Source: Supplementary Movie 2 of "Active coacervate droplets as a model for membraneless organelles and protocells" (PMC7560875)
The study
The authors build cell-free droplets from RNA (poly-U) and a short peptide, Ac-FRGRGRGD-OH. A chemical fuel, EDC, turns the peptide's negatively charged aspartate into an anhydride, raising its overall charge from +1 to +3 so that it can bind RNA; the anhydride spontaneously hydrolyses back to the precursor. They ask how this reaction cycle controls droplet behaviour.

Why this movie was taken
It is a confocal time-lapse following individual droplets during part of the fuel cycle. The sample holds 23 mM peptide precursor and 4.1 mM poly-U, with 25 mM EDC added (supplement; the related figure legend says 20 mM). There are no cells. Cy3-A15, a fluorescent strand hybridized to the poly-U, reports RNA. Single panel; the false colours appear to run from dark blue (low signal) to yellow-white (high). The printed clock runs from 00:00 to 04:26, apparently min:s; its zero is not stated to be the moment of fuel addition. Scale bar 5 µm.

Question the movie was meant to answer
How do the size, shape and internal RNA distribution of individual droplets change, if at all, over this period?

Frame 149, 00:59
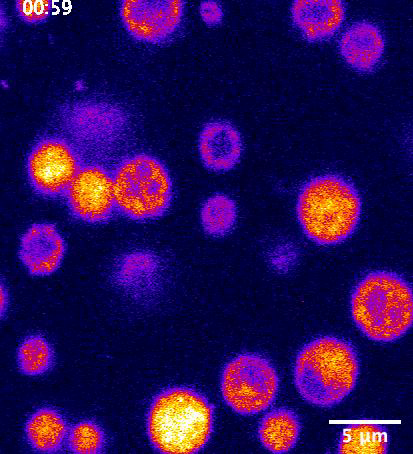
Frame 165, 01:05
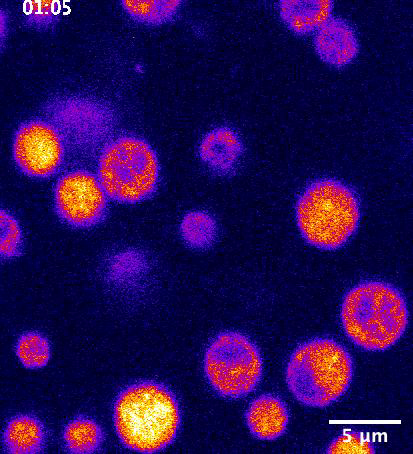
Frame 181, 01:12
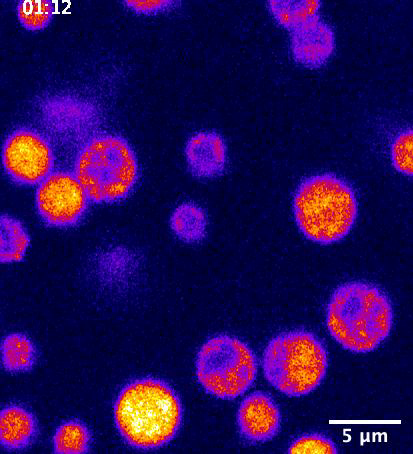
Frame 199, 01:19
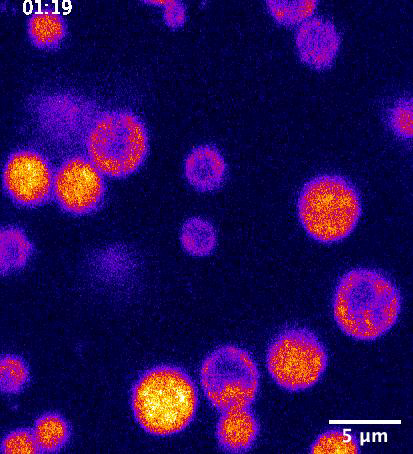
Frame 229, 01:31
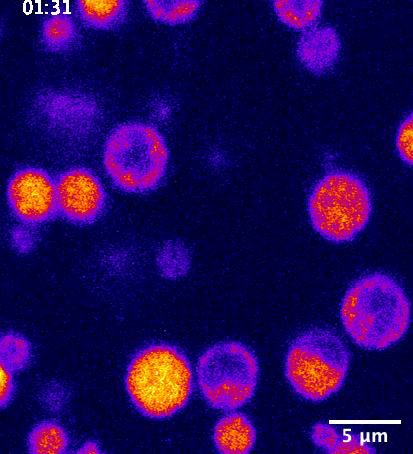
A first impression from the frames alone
A clearly two-phase droplet becomes nearly even while its neighbours go on demixing. Frames show a dense poly-U mass beside a dim cap inside a thin rim at 00:59-02:09, then a nearly even section from about 02:16 that remains even to the end, over two minutes. It grows little, unlike the hollowing droplets. Rotation could hide the cap briefly, but this long an absence is harder to explain that way. Inference: the cap may have remixed or been expelled through the rim, so demixing may be reversible or have a second outcome that avoids hollowing and breakup.

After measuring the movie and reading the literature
Droplet's dim side probably turned out of view
One RNA droplet with a bright and a dim side later looked nearly uniform in the imaged slice; its brightness argues against the two sides mixing again, but without depth imaging we cannot tell whether the dim part turned out of view or was expelled.

No z-stack exists, so what happened to the dim compartment is untested. What follows concerns one event in one of four tracked droplets.

The droplets are poly-U/peptide coacervates losing their binding partner as fuel runs out, and RNA-poor compartments open inside them. The first reader chose one with a dense side and a dim cap that later looked even, and proposed remixing or expulsion.

The late loss of a large cap is real in the section. With a strict mask, a dim area above one fifth of the section appears in 11 of 24 windows before frame 343 and 0 of 41 afterwards. Two neighbours meanwhile go on hollowing, and none of the three other droplets permanently lost a dim area once it formed. But the description is incomplete. The cap had already nearly vanished at 191-199 and 247-255, and it was back at 263-295. Small dim patches and fringes also appear afterwards.

Remixing would spread dense RNA through the cap and lower the bright level by about a fifth. Relative to neighbours the level changes by 0 to -4%. Remixing is therefore unlikely, provided the section represents the volume.

Expulsion would keep that level but shrink the droplet by about 10% in radius. No lasting step is seen, but scatter is nearly as large as the expected step, so this is weak. Sixteen consecutive kept frames across the change show no jet or rupture. The cap instead fades into a soft fringe while this droplet's edge softens and the neighbours' stay sharp. That fits movement in depth.

I favour an out-of-plane compartment, at about 50%. The main evidence against it is persistence: earlier absences lasted seconds, this one over two minutes, and other droplets do not hide their compartments this way. A preferred orientation could explain that but was not tested. Quiet expulsion remains at about 30%, shrinkage or subdivision about 15%, remixing about 5%.

The other movies do not decide it: Movie 1 is the same recording, and Movies 3 and 4 show fragmentation.

The source paper describes vacuole growth, swelling and fragmentation; Figs 3 and 4 show hollow droplets, and I found nothing about a lost cap. The nearest paper opened, PMC10582082, reports vacuole expulsion with shell collapse in related fuelled peptide coacervates, and DNA droplets show vacuole popping (PMC10275875). Even a true loss would probably be a new case of a known kind. A fast z-stack would settle it.

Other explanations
1. Expulsion of the cap, leaving a compact droplet (about 30%). For: the large cap never returns (0 of 41), T does not swell as V and B do, the dense level need not change, and expulsion with shell collapse is published in a related system. Against: no jet, rupture or abrupt deformation in 16 consecutive kept frames, 323-353 (every second frame). Losing roughly 25-30% of volume (section fraction taken as volume fraction) should cut the radius about 10%, to near 2.1 um; measured 2.27 +/- 0.13, but the scatter (0.13-0.19) is close to the expected 0.24 step, so this test is weak. A dip to 2.04-2.06 at 335-343 recovers by 351-399, and a larger dip (1.92-1.95 at 247-255) preceded the cap's return.
2. Cap shrunk or split into small pockets (about 15%). For: patchy interior at 389-461, shared rms about 0.08 versus 0.03-0.07 in controls. Against: at the end the fine pattern does not repeat (r=-0.04 at 629-665).
3. Remixing (about 5%). Predicts the dense level falls about 20% relative to neighbours (section mean/dense 0.78). Observed: dense/B median 0.790 to 0.789; dense/B p95 0.697 to 0.669; dense/V p95 1.017 to 0.975, i.e. 0 to -4%. Caveat: section fraction may not equal volume fraction.
4. Display, bleaching or duplicate-frame artefact: no duplicate kept frames, 0.3-0.5% of pixels near saturation; dimming is shared by all droplets, so it cannot act on T alone.

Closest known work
PMC10582082 (opened by keyword passages): nearest. Chemically fuelled peptide coacervates; multiple vacuoles form and fuse during dissolution, and the vacuole interior can be expelled with the shell collapsing to a droplet, repeatedly. Same outcome as the expulsion rival, but there identified as such; here no expulsion is seen. Left as new: at most one unproven case in the poly-U/FRGRGRGD system without swelling or visible rupture.
PMC10275875 (opened by keyword passages): DNA nanostar droplets, cycles of vacuole growth, popping, deflation and motion; different chemistry, enzyme-driven.
PMC7560875 (source, opened): vacuole growth and fragmentation only.
PMC9828839 (search listing only): fuel-controlled multiphase coacervates with two polyanions.
PMC13031873, PMC9400878, PMC13485242 (search listings only): related fuel-driven droplets.

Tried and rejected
First segmentation clipped the dim cap; wider outlines were used later. Ray-cast radius is unreliable with the cap in view. The looser dim-area mask counts soft edge: it gives 18 of 41 late windows above 0.15, versus 9 of 41 above 0.10 with the strict mask, so the late fringes cannot be counted as a returned cap. T/B ratios after about frame 430 were dropped because B hollows. Split-half correlation did not separate real texture from solid-droplet texture. A global focus change was rejected because V and B keep narrow edges at 327-359. Movie 1 was rejected as a replicate.

